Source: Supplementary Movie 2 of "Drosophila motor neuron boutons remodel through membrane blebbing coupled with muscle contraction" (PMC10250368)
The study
The authors use live imaging and genetics at the neuromuscular junction of third-instar Drosophila larvae to ask how motor neurons that are already wired add new presynaptic boutons (rounded swellings of the axon membrane where synapses sit) when activity rises, and what the cytoskeleton and the surrounding muscle contribute.

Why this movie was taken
It is part of the basic description of the presynaptic membrane after acute stimulation, with no other manipulation. The semi-dissected larva was depolarised with high-potassium saline (90 mM K+, 1.5 mM Ca2+) and then imaged on a spinning disk confocal. It was not anaesthetised, so the tissue can move. CD4-Tomato, a membrane label driven in all neurons by NSyb-Gal4, is shown in grey; muscle is not labelled. Single panel; the arrow marks the site of interest. The printed clock runs from 00:00 to 26:31 (apparently min:s), with frames every few seconds. Scale bar 2 µm. Whether pulsed or single long stimulation was used here is not stated.

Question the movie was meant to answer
Does the shape of the neuronal membrane change after stimulation, where, in what manner and over what time?

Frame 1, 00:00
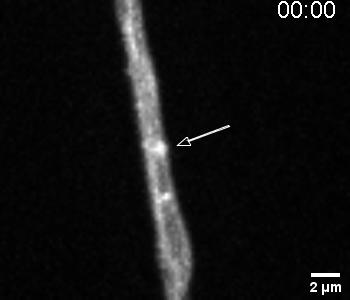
The motor axon of a larval fly runs along its target muscle and swells into boutons, where depolarisation opens calcium channels, synaptic vesicles fuse and glutamate reaches receptors on the muscle. In this larva, high potassium has already depolarised the terminal directly, and probably the muscle too, so the question is what the neuron's membrane does afterwards. From other work, patterned high potassium can add new boutons at this junction within half an hour, at first without postsynaptic specialisations (PMC6709223). Such an outgrowth would need extra membrane, a local change in the cytoskeleton beneath it, and room to push into or along the unlabelled muscle.

At present the neuron shows no separate outgrowth at the marked site. CD4-Tomato outlines a continuous process about 1.6 µm wide with nearly parallel sides, widening further along into a shallow swelling that could be an existing bouton. Membrane label is already concentrated at the arrow in a compact body at one edge of the neurite, reaching about 0.3 µm past it, with a fainter spot at the opposite edge and a second short band before the swelling. These may be membrane folds, internal membrane stores or boundaries between overlapping stretches of neurite; one image cannot tell. Whether the marked body is a starting point for growth remains to be seen.

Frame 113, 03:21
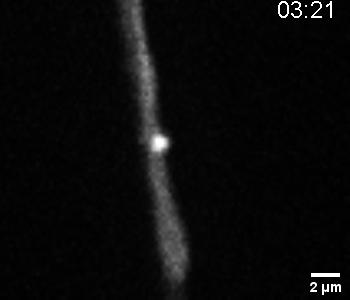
The neuron does not yet visibly deform its membrane at the marked site. The membrane-rich body, already at one edge of the neurite at 00:00, keeps its place and its slight projection of about 0.3 to 0.4 µm past the edge until about 03:10, without gathering, swelling or pulling back. It stays about twice as strongly labelled as the shaft, and no dimmer bud shows beside it. If the depolarised neuron is preparing to grow here, the preparation is not one that CD4-Tomato reports, such as calcium entry or a weakening of the actin cortex.

Between about 03:10 and 03:21 the body seems to stand out further, to about 0.6 µm, but in the same seconds the shaft thins and loses label, so this is probably the neurite tilting out of the focal plane. The body loses less signal than the shaft, which suggests that it lies at a different depth, on the upper or lower flank of the axon. Folded surface membrane and a store of internal membrane lodged against the edge are both possible, because the label marks the two alike. Growth along the viewing axis cannot be excluded.

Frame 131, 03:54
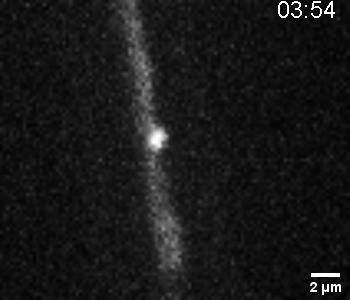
The neuron holds its membrane-rich body without visibly enlarging it or pulling it back over these 33 seconds. The body stays rounded, about 1.3 µm across and attached to the same edge of the shaft, which has not sprouted anywhere else. Its persistence since 00:00 matters: in many other cells, blebs inflate for some 10 to 30 seconds and are retracted within one or two minutes as actin and myosin rebuild the cortex (PMC4632591). A body that keeps its place and brightness for almost four minutes does not behave like such a bleb. Folded membrane or an internal store lodged at the edge would look this steady, as would an older, stabilised protrusion.

Signal falls severalfold along the whole neurite from 03:36 to 03:54, while the body keeps its brightness relative to the shaft. This fits tissue leaving focus, so the graininess and the body's slightly ragged outline show neither membrane loss nor new protrusions.

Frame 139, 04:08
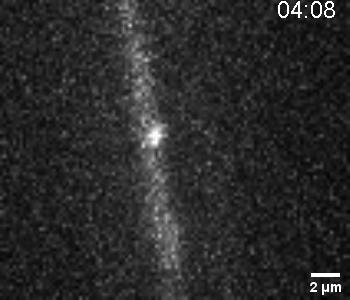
The neuron keeps its membrane-rich body in place, with no measurable growth, retraction or detachment over these 14 seconds. The body stays attached to the same edge of the shaft, and its small changes in outline reverse from one frame to the next, so they are not evidence of blebbing cycles or filopodia. It has now lasted more than four minutes without a change that focus cannot explain, which argues against a bleb that quickly inflates and retracts. Its steadiness does not tell us whether it is folded surface membrane, an internal store or a small protrusion made before imaging began.

Body and shaft both become harder to separate from the background and fade in step, which fits the whole neurite drifting out of focus, perhaps as the unanaesthetised muscle moves, better than a local loss of membrane. A slight change in the body, or growth along the viewing axis, could go unseen at this signal level.

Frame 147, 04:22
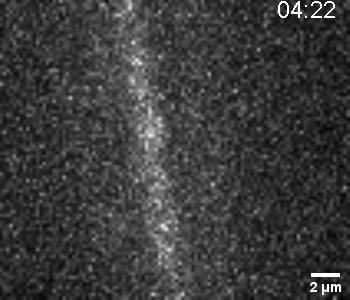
The neuron shows no clear growth or retraction at the marked site here; its membrane-rich body is most likely still there but leaving the focal plane. The body's contrast falls by about half over these 14 seconds, in small steps that go up as well as down, and by 04:22 only a faint, broad patch of CD4-Tomato remains at the same place. The fade continues the one that began at about 03:10 and takes the shaft with it, so movement of the whole terminal, perhaps through slow change in the unanaesthetised muscle, explains it better than the neuron reabsorbing the body.

Detachment is not supported either, as no separate structure appears beside the neurite. Still, a local collapse cannot be excluded from these frames. A body that returns at the same site when focus recovers would favour persistence; a smooth shaft in sharp focus would point to loss.

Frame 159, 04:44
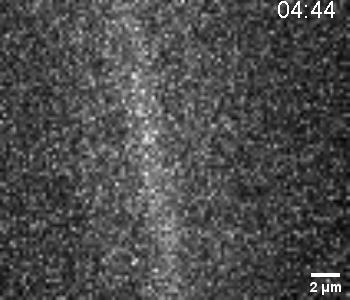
The neuron most likely still carries its membrane-rich body, and nothing here shows it growing, retracting or detaching. A compact patch of CD4-Tomato can still be made out at 04:26 and, more faintly, at 04:33 at the same place on the shaft. Its flickering between frames is no larger than the noise, so it should not be read as the neuron losing and re-forming the structure.

From 04:37 the patch can hardly be told from the shaft, and by 04:44 not at all. The whole neurite fades and broadens with it, which fits the terminal moving out of the focal plane, perhaps carried by the muscle, better than a change in the body alone. Bleaching may add to the dimming but would not blur the edges. Whether the membrane changes shape from here cannot be judged until focus returns.

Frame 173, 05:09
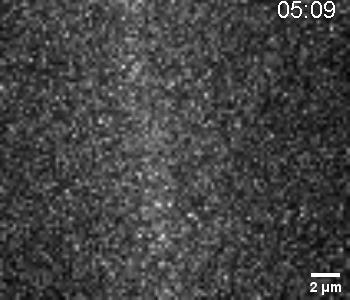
The marked site on the motor axon cannot be followed over these 25 seconds, so growth, a stable hold and loss of membrane all remain possible. The axon shaft can still be traced as a faint continuous strand until about 04:55, with no distinct body or bud beside it, then spreads into a diffuse haze by 05:02 and is barely distinguishable by 05:09. Because CD4-Tomato fades along the whole visible neurite, the terminal has most likely moved further from the focal plane. A local change at one site would not blur the shaft, and a real loss of axon membrane on this scale would be expected to leave swellings or fragments, which are not seen.

The fade has deepened steadily since about 03:10. That would suit a slow change in muscle tension after the high-potassium depolarisation better than a single twitch, though drift of the preparation could do the same. The persistence of the membrane-rich body is supported only up to about 04:33.

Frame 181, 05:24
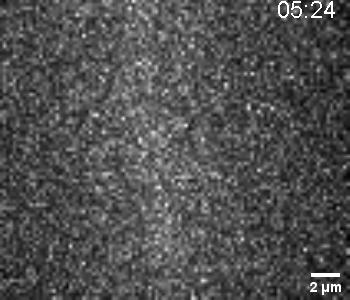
The motor axon remains out of reach over these 15 seconds, so nothing can be said about whether its membrane grew, held or shrank at the marked site. CD4-Tomato persists only as a broad, faint haze along the axon's earlier course, a little easier to trace at 05:16 but with no shaft edges or membrane-rich body at any point. The haze keeping its course suggests that the axon is still in place and that the terminal has shifted mainly in depth rather than sideways.

The terminal has now been badly out of focus for about half a minute, whereas a single larval muscle twitch normally relaxes within about a second. A sustained change in muscle length or tone, or slow drift of the preparation, therefore remains the likelier cause, though the unlabelled muscle cannot show which. Bright specks that change from frame to frame are noise, not vesicles or shed membrane.

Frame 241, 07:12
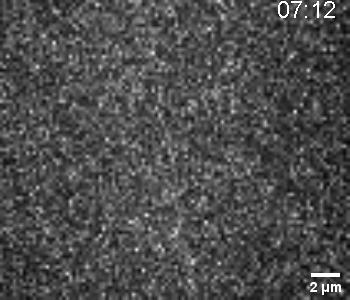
The motor terminal stays out of focus for these 108 seconds, so the fate of the marked site remains unknown. CD4-Tomato is still a faint, broad haze along the axon's course at about 06:00, then becomes so weak by 07:12 that neither shaft nor membrane-rich body can be placed in a single frame. This further fading fits a terminal still moving away in depth, with bleaching possibly adding to it. Rhythmic muscle contractions should carry the axon back through focus now and then, and no return is seen, so slow drift or a lasting change in muscle length remains more likely.

The site has now been unseen for more than two and a half minutes since 04:33. In other cells that is long enough for a bleb to inflate and retract (PMC4632591), and at this junction new boutons can bud within minutes (PMC6709223). The neuron could therefore have begun an outgrowth, or made and withdrawn one, without our seeing it.

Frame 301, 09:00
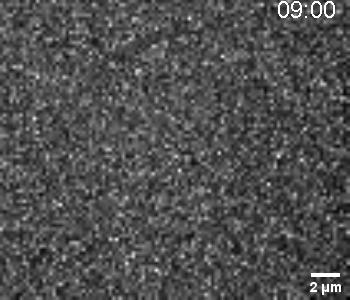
The motor neuron shows no membrane event that can be read over these 108 seconds: its terminal is still out of the focal plane, and neither shaft nor membrane-rich body emerges from the noise in any single frame. What remains is a very broad, weak haze. Taken over the whole interval it still leans along the axon's earlier course, so it is probably CD4-Tomato light from the defocused terminal, with uneven illumination adding to it; the axon has most likely moved in depth rather than away. Specks and short streaks do not persist, so they are not filopodia or shed membrane.

The site has now been unseen for almost four and a half minutes since 04:33. That falls within the period when, from other work, stimulated terminals at this junction can add boutons, so the neuron may have grown or withdrawn membrane here unobserved. The displacement has outlasted any single contraction, but this unlabelled muscle cannot show whether lasting tension or drift of the preparation is responsible.

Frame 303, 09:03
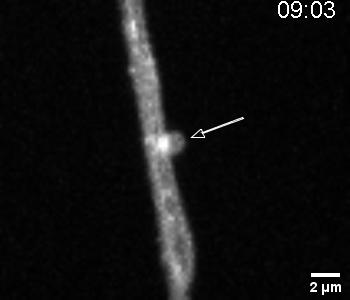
The motor neuron now carries a distinct rounded bud at the marked site, formed while it was out of view. The bud is about 1.6 µm across and projects just over 1 µm from the shaft. No such bud stood beside the membrane-rich body while the axon was last in focus, up to about 03:10, so the neuron reached this size in at most about six minutes, unless a very small bud was hidden in the body's glare. The whole axon returns to focus within three seconds, by refocusing or tissue movement, so the sudden appearance is not the growth rate. One slow expansion, a fast burst, or an earlier bud that was withdrawn and replaced would all fit.

The bud is dimmer than the membrane-rich body, which keeps the size and relative brightness it had at 00:00 and now lies at the bud's base. A faint rim suggests a fluid-filled membrane bubble. That fits pressure-driven blebbing, although actin and pressure remain unseen. The body may be folded membrane or a reserve feeding the bud. The shaft is continuous and otherwise smooth, so the response is local rather than general swelling or degeneration.

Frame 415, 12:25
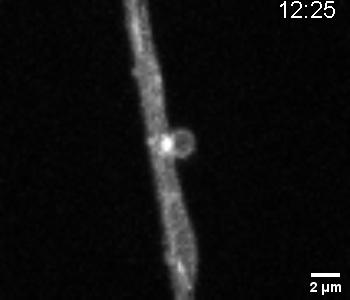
The neuron is inflating its bud, in the first growth that can be followed directly. The bud widens from about 1.6 to 2.15 µm and projects about 1.7 µm from the shaft by 12:25, against just over 1 µm at 09:03. The diameter grows fastest in the first minute and a half, at about 0.2 µm per minute, then slows to about 0.14, as expected if a roughly constant inflow fills an ever larger sphere. There are no pulses or retractions, and the shaft stays in reasonable focus, so a focus shift alone is an unlikely explanation.

CD4-Tomato now outlines a rounded shell around a dimmer lumen, as expected for membrane bulging over incoming cytoplasm with few internal membranes. This favours pressure-driven blebbing, but minutes of expansion are far slower than the 10 to 30 seconds typical of blebs in other cells (PMC4632591). Resistance from muscle, or a limited supply of membrane or cytoplasm, probably sets the pace.

If roughly spherical, the bud has gained about three quarters of its surface area again. The membrane-rich body at its base could supply some of this, but it does not visibly shrink; lateral flow from the shaft or exocytosis remains possible.

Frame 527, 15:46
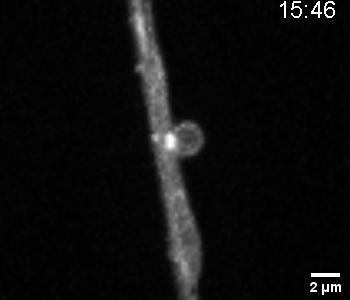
The neuron keeps inflating the same bud, widening it from roughly 2.15 to 2.5 µm and pushing it about 2 µm beyond the shaft by 15:46. The diameter grows more slowly than before, at about 0.1 µm per minute, but for a sphere the volume still rises by a little under 1 µm³ per minute, so inflow has hardly changed. The bud stays round and enlarges without a clear burst, pause or retraction, which strengthens the case for a sustained pressure difference across a yielding membrane; a filopodium-like outgrowth would more likely lengthen or send out thin tips. The smooth curvature also suggests that any muscle resistance is spread evenly around the bud.

The bud has gained about a third more surface and about half again its volume. The volume gain equals that of only a micrometre or two of shaft, so cytoplasm could flow in without obvious local thinning. The membrane-rich body remains at the base, so it may mark a stable neck or fold rather than a store being used up. A tiny knob farther along the axon persists without inflating, so the shaft is not perfectly smooth, but growth remains local.

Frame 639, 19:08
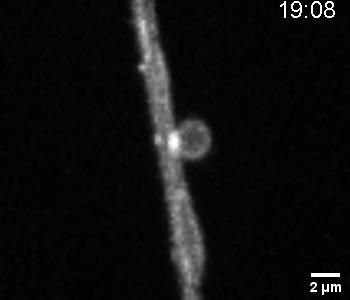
The neuron continues to inflate the bud without a pause or retraction, from about 2.4 to 2.8 µm across, so it is now clearly wider than the shaft beside it. If the bud is roughly spherical, its diameter grows at a similar pace to before but its volume gain is larger, about 4 µm³ against 2 to 3, so inflow shows no sign of stalling.

The surface grows by about another third. Because lipid bilayers rupture after stretching only a few percent, the neuron must be supplying or unfolding membrane. The CD4-Tomato rim stays continuous without obvious dilution, which fits labelled membrane flowing in from the shaft or being added by exocytosis.

The membrane-rich body still sits at the base, with a small labelled spot on the opposite side of the shaft that does not inflate, so only one side yields. The shaft just beyond the bud looks slightly narrower, possibly from lost cytoplasm, but a focus change could do the same.

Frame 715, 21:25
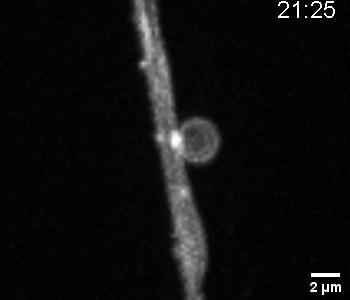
The neuron inflates the bud faster now, from a base that barely widens, taking it from about 2.85 to 3.2 µm across and about 2.8 µm beyond the shaft. The diameter grows at about 0.15 µm per minute, against 0.1 to 0.12 in the preceding minutes; for a sphere that means about 5 µm³ in just over two minutes, so inflow has risen to about 2 µm³ per minute. A focal plane closer to the bud's equator could add a little to this, because the shaft's edges also become more distinct. A larger sphere needs less pressure to expand against the same membrane tension, which could let the bud speed up without a stronger push.

The bud now bulges well beyond its narrow attachment at the membrane-rich body, as expected if membrane yields through a local gap in the cortex whose edges hold. That remains a guess, because neither actin nor a true neck is resolved. The CD4-Tomato rim stays smooth and continuous, so membrane supply still keeps up. The shaft just beyond the bud does not thin further, which weakens my suggestion that it was losing cytoplasm locally.

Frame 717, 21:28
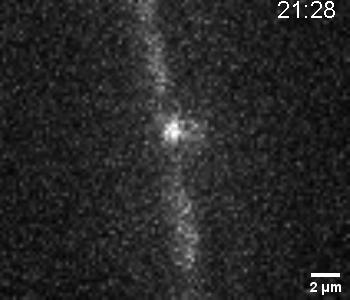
The motor terminal has most likely been carried out of the focal plane within three seconds, so the bud's apparent shrinkage should not be read as retraction. CD4-Tomato weakens along the whole axon, and the membrane-rich body shifts by a little over half a micrometre, mainly along the axon. Movement of the unanaesthetised muscle, which could pull the axon lengthwise as well as in depth, would explain this, although a stage or focus adjustment is also possible and the muscle is not labelled.

Only a faint, incomplete ring roughly 2 µm across remains beside the membrane-rich body, still on the same side of the axon. A section about a micrometre from the centre of a 3 µm sphere would look like this. True shrinkage to that size would mean expelling about three quarters of the bud's volume in three seconds, after minutes of steady inflation. The dim stretches of shaft beside the bud's base are not evidence of severing. The membrane-rich body stays visible probably because it is so heavily labelled, and possibly because it extends in depth.

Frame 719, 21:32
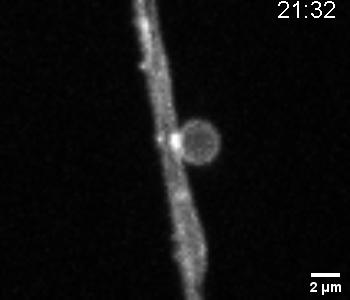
The motor neuron has kept its bud at full size, so the apparent shrinkage at 21:28 was the terminal leaving the focal plane, not retraction. By 21:32 the bud is again a smooth sphere about 3.2 µm across, as at 21:25, on the same side of a continuous shaft, and the membrane-rich body is back in its former place along the axon. To collapse and refill in these few seconds, the neuron would have to move cytoplasm dozens of times faster than during the steady inflation. An excursion this short suits a muscle twitch, although refocusing could do the same.

The bud stays round and attached through the disturbance, so its connection is probably mechanically sound, but cytoplasmic continuity through the base is not resolved. CD4-Tomato still marks an unbroken rim around a dimmer interior, with no sign of rupture or collapse. The membrane-rich body remains wedged between bud and shaft, and the small knobs elsewhere have not inflated, so yielding is still confined to one site.

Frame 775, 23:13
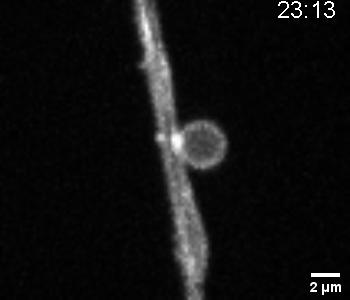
The neuron keeps inflating its bud after the brief displacement, taking it from about 3.2 to 3.4 µm across and roughly 3.1 µm beyond the shaft by 23:13. The far side advances by about 0.4 µm, without a burst or retraction, at about 0.12 µm per minute in diameter. That is slightly slower than just before the disturbance, but for a sphere the inflow, about 2 µm³ per minute, is nearly unchanged, so the movement did not reset growth. The bud's centre also moves outward and a little along the axon toward the older swelling, so the bud swings slightly about its attachment at the membrane-rich body, and the attachment begins to taper.

If the bud is roughly spherical, it has gained about 18 µm³ since 09:03, the volume of some 10 µm of this shaft, or half the length in view. The shaft has not thinned to match, so cytoplasm probably flows in from beyond the field, or water enters across the membrane; the label cannot separate these. CD4-Tomato keeps an even rim as surface grows by about an eighth, so membrane supply keeps pace. The lumen shows no accumulation of internal membrane, so nothing here yet indicates maturation into a vesicle-filled bouton.

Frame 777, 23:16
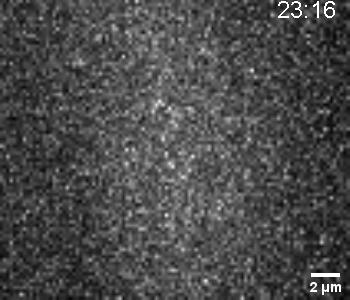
The motor terminal has left the focal plane within three seconds, so this frame cannot show whether the neuron's bud is still growing. Shaft, bud and even the heavily labelled membrane-rich body vanish together, leaving at most a broad CD4-Tomato haze near the axon's course. Bursting or retraction of the bud would not erase the shaft, and a disintegrating axon would be expected to leave fragments, so displacement of the whole terminal is by far the likelier explanation.

The shift is probably larger than at 21:28, when the membrane-rich body and a reduced section of the bud stayed visible; a sphere 3.4 µm across should disappear only after moving at least about 2 µm in depth. A strong contraction of the unanaesthetised muscle could do this, as could a focus adjustment. Inflation is therefore supported only up to 23:13. If the bud returns at that size or larger, its attachment and membrane will have withstood the disturbance.

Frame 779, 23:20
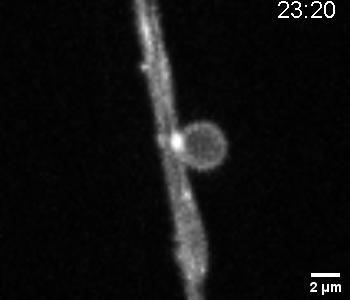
The motor neuron has kept its bud through the larger displacement, so the disappearance at 23:16 was the whole terminal leaving the focal plane. By 23:20 the bud is again a smooth sphere about 3.4 µm across, the same as at 23:13 within measurement error, beside a continuous shaft. At the recent pace it would gain only about 0.02 µm in these seconds, so the lack of visible growth does not mean inflation has stopped.

The quick return resembles the 21:28 excursion and suits a brief muscle contraction, although refocusing remains possible. The bud is neither torn off nor dented, so its membrane and attachment probably tolerate the strain. CD4-Tomato forms an unbroken rim that merges with the shaft beside the membrane-rich body, as expected for an attached bud, but an open neck is still unresolved. The weak label across the lumen could be out-of-focus membrane above and below, so it does not show vesicles arriving.

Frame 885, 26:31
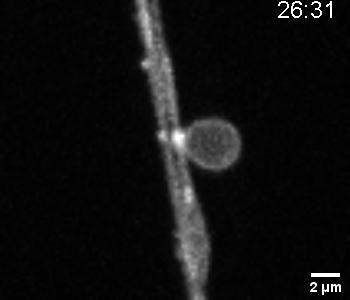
The neuron keeps enlarging the bud to the end of the movie, but now lengthens it more than it widens it. The bud grows from a near-sphere of about 3.4 µm to a rounded pear about 3.7 µm wide and 3.9 µm long, reaching roughly 3.9 µm beyond the shaft. That adds about 6 to 7 µm³ in just over three minutes, close to the previous 2 µm³ per minute, so the inflow of cytoplasm or water shows little sign of running down.

The far side advances by about 0.7 µm while the width gains only 0.2, and the bud's near side tapers to the membrane-rich body. The attachment may therefore be drawing out into a short neck, the shape that links neighbouring boutons in mature terminals, although tilting of the bud could look similar.

The CD4-Tomato rim stays as bright as before and the lumen no brighter, so there is still no sign of internal membrane filling the bud. Over some 17 minutes it has grown continuously, without visible retraction or a thin extension. This best fits slow, pressure-driven blebbing toward bouton size; actin, muscle force and synapse formation remain unseen.

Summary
Strong depolarisation of a motor axon normally drives calcium entry and vesicle release, and patterned high potassium can also add boutons within half an hour (PMC6709223). In this larva, recorded after high potassium, the axon already has a compact membrane-rich body at the marked site at 00:00, reaching about 0.3 µm past its edge. The body stays unchanged until about 03:10; its later apparent bulge comes with loss of focus. The terminal then fades until 09:03, when the axon carries a rounded bud about 1.6 µm across beside the body. The neuron inflates it without visible retraction to a pear-shaped bud about 3.7 by 3.9 µm at 26:31, still attached at the body. Brief disappearances at 21:28 and 23:16 are displacements, since the bud returns at full size within seconds. CD4-Tomato outlines a smooth shell that does not dim, so the neuron keeps supplying or unfolding membrane as cytoplasm or water enters. Slow, pressure-driven blebbing fits best, but actin, pressure and muscle force are not seen.

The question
The movie answers this partly. It clearly shows the membrane changing shape after stimulation: one side of the axon, at one site, grows a rounded bud with no thin extension seen. The bud widens by roughly 0.12 µm per minute between 09:03 and 26:31: fastest just after 09:03 (about 0.2), slowing to 0.1, then faster again from about 19:00 to 21:25 (about 0.15). The shaft keeps its width within about a tenth. Initiation is hidden between about 03:10 and 09:03, so an earlier burst or retraction could have been missed. Growth had not stopped at the end. One site cannot prove that stimulation caused it, especially as the paper's unstimulated example (Supplementary Movie 5) also shows new outgrowths. Bouton maturation is not shown.

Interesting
The bud arises at a membrane-rich body present from 00:00 and still at its base at 26:31, with little change in size or relative brightness. In the paper's fast example (Supplementary Movie 1), a bouton pops out within about half a minute from the edge of a similar membrane-rich patch, which stays at its base. The patch could mark a weak cortex or a membrane reserve. The association is clear in these two cases, its role a guess. Imaging from before stimulation with actin and endosome markers, then ablating the patch, would test it.

Volume gain, if spherical, rises from just under 1 to about 2 µm³ per minute near 19:00 to 21:00 and then holds, about 26 µm³ in all, without matching shaft thinning in view. Inflow may come from distant cytoplasm or as water. I am fairly confident of the trend, though a focus change could exaggerate the step, and not of the source. Photoactivating cytosolic GFP in the shaft, or changing osmolarity, could separate them.

A small labelled spot sits opposite the bud, and from about 20:00 the shaft shows two parallel bright strands. The membrane-rich body and the spot may belong to two apposed neurites, only one of which yields, or the strands may be the edges of one tube. Confidence is low; single-neuron labelling or electron microscopy would decide.

